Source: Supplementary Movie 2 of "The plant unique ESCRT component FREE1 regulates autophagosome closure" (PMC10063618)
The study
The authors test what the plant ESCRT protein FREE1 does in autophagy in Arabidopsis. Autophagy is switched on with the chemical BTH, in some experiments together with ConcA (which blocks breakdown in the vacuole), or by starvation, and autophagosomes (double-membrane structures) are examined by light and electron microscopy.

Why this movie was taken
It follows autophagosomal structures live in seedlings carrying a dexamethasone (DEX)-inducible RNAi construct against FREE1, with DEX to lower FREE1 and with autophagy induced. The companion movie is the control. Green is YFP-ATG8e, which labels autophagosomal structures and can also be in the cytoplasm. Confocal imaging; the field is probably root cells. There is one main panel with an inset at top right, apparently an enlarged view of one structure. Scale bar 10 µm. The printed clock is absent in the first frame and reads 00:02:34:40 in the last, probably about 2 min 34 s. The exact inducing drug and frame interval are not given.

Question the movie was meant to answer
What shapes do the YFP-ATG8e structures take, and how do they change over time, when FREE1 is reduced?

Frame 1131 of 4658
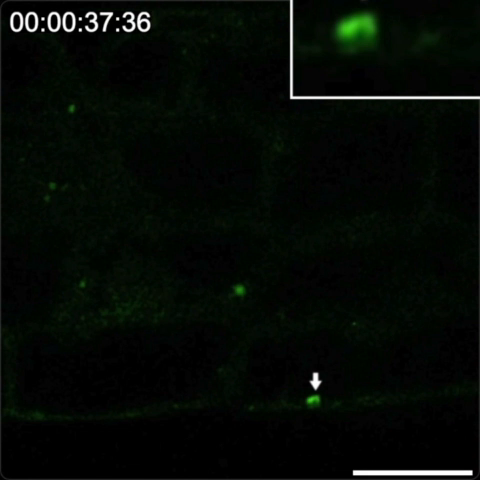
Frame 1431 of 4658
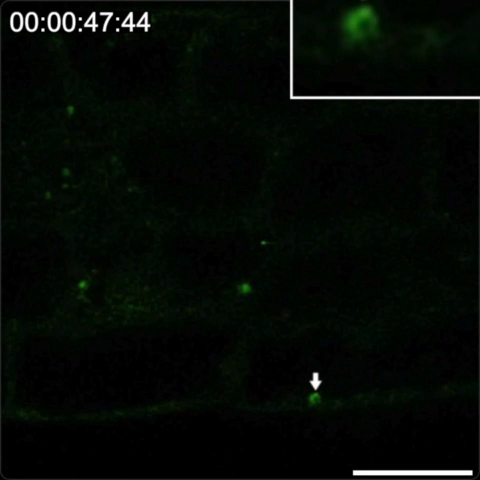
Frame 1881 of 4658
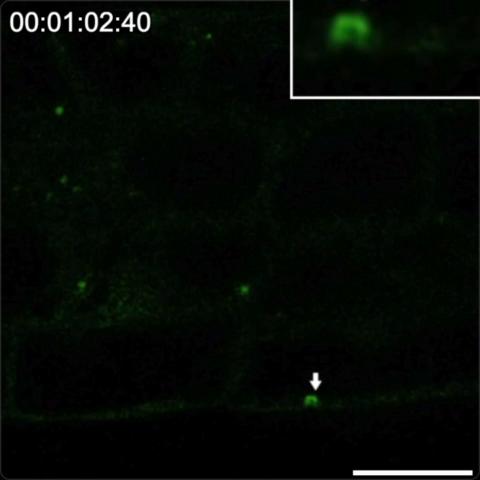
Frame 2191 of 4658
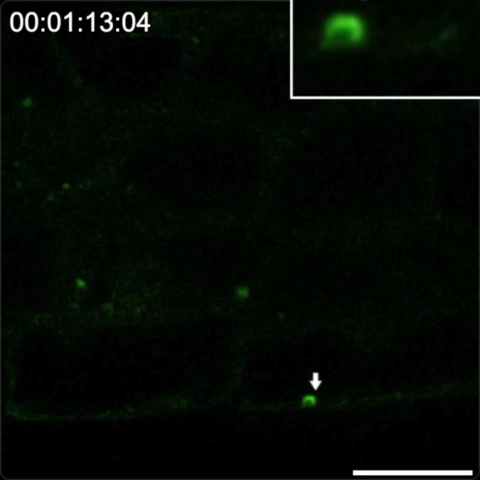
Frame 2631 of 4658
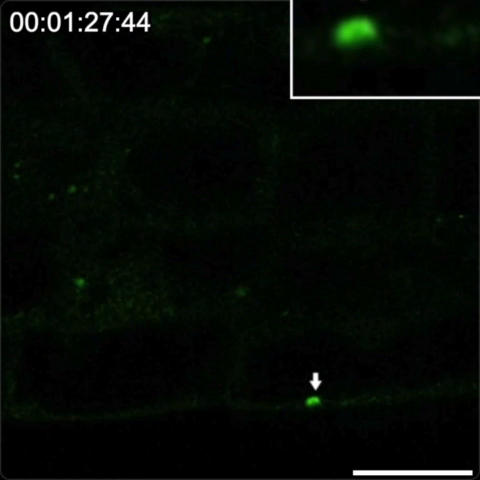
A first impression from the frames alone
One cup-like phagophore persists with repeatedly reversing near-rings and no stable closed outline. Seen: arch (1131), near-ring (1431), inverted U (1881), arch again (2191-2917), near-ring (3081), hook (3421-3447), unequal near-ring (3911, 4261), with size near 1.0-1.5 µm throughout. Established: ESCRT proteins carry out the final scission in yeast and animal cells, so lowering FREE1 could leave a fully shaped but unsealed cup. Inference: stable size and retained ATG8e place the possible hold-up after bending and expansion, at rim closure. Reversals could also be rim opening and closing, or only tilt. One structure cannot prove a defect, and the pore is below resolution.

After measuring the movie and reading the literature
One lasting open-looking cup turns without visibly closing
In one plant seedling with lowered FREE1, one cup-shaped autophagy structure kept a one-sided gap while in view and mostly turned, instead of repeatedly opening and closing its mouth.

The tests that would settle this finding are missing: volume imaging or EM of this same body, a closure assay on it, rescue with FREE1, and cup lifetimes in many plants. What follows describes one body in one movie.

Seen. One ATG8e cup at the cell edge keeps a gap on one side through most of 134 distinct images. It is 0.8-1.0 µm wide and does not grow. Its weakest rim sector is below half of its strongest in 123 of 134 images, and its outline encloses a hole in only 3 of 134. The only other lasting large body in the movie is a solid spot.

The first reader's reversing near-rings do not hold up. None of the four named near-rings encloses a hole. Two are as deeply gapped as the arches; the later two are shallower. Before about frame 3030 there is one broad group of shapes, not two. Later the gap swings steadily from the outer edge round to the left and up. Rotating the images improves their match to the earlier cup more than the same freedom does for a control body.

Against my reading: the rotated match is not perfect, the body narrows during the turn, and a simple cup tilted out of the plane should then have shown a hole in more images than it did. So some change of shape, depth or label is left. A sealed body with a very bright cap gives the same measurements. Late control images lack a hole in 26 of 63 cases and their gap direction is also fairly steady, so these tests separate the bodies only in degree. The cup enters and leaves by focus, so its lifetime is unknown.

The control is a weak match. Its one followed body grows from 0.82 to 1.59 µm, is noisier, and ends as a single held image.

The paper already draws the main conclusion. It says these bodies could not close, titles this movie as unsealed, and counts similar arcs in Fig. 1, with protease and EM support. It notes that single sections can mislead. A reviewer found the original movies unable to show closure. Supplementary Fig. 3 could not be opened. Open autophagosomes after ESCRT loss are known in yeast and human cells.

Left as new is a small correction: in 1 of 1 cup, changes of outline are mainly turning. A block at closure, its cause, and whether it comes at the last pore or earlier are untested here.

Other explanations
1. Sealed body with very uneven ATG8e (about 20%). For: ratio and hole test cannot exclude a strong cap. Against: lasting notch and limbs in averages; the paper's protease and tomography data on other bodies.
2. Repeated real opening and closing (about 7%). For: slow ratio changes (autocorrelation 0.68), lower rotated match in 3721-3980. Against: no two-state pattern in 1121-3033, named near-rings enclose no hole.
3. Normal phagophore watched briefly (about 20-25%, compatible with the cup reading). For: 104 s of playback, unknown true lifetime, one body. Against: no growth here, while the followed control body went 0.82 to 1.59 µm; that growth may itself include focus change.
4. Change of focus, deconvolution or display (about 10% as the main cause of the shape). For: brightness follows position (rho 0.88); the paper's confocal imaging used deconvolution. Against: direction changes smoothly over tens of images.
5. Label on another wall-side organelle (under 5%). This body was not correlated with EM; the paper's immunogold barely found such label.

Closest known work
Nearest: PMC10063618 (opened, passages and Fig. 1), the source. Same structure and the same conclusion, failed closure. Left over: only the image analysis of 1 body, that its outline changes are mainly turning rather than repeated closing.
PMC6548130 (opened, passages): open autophagosomes in yeast snf7 and vps4 mutants; time-lapse resolves clusters of dots, not one turning cup.
PMC6054611 (opened, passages): unclosed phagophores after CHMP2A loss in human cells; warns of 2D EM limits.
PMC11187125 (opened, passages): Arabidopsis calb1, more open autophagosomes (62.9% v 42.6%) and protease assay; no rim tracking in passages read.
PMC12013414 (opened, passages): closure blocked by VPS37A depletion in human cells; no cup turning in passages read.
PMC11135841 (opened, passages): live SIM of finger-like mammalian phagophores, ESCRT-dependent sealing; different shape.
PMC10762205 and PMC9584626 (listing only, not opened): phagophore shapes by EM; plant autophagosome maturation.

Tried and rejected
Two states in 1121-3033: not supported. Over all 134 images two components do fit better (BIC -302.5 v -278.3); the highest ratios are in the turning phase. Out-of-plane tilt alone for 3721-3980: predicted holes are missing in 11 of 12 images. Purely rigid turn: not fully supported (best match 0.88-0.93). Rim ratio alone as a closure test: rejected, late control median 0.44. Steady bleaching: not the pattern, block means of total label go 87k, 81k, 118k, 90k, 68k, 85k, 103k, 66k. Wall drift as cause of body height: not supported (rho -0.39 and 0.03). Splices in Movie 2: none found apart from slow repeats, a near-identical first pair and blank frames at the end. Control end: one still held from about frame 4465 (correlation 0.99 with the end), so its clear final ring is one image; the 63 late images exclude it. Clock: matches playback at 30 frames/s with 1/60 s last field, so true elapsed time is unproven. Search for matching cups elsewhere in Movie 2: 0 of 1 other lasting large body.

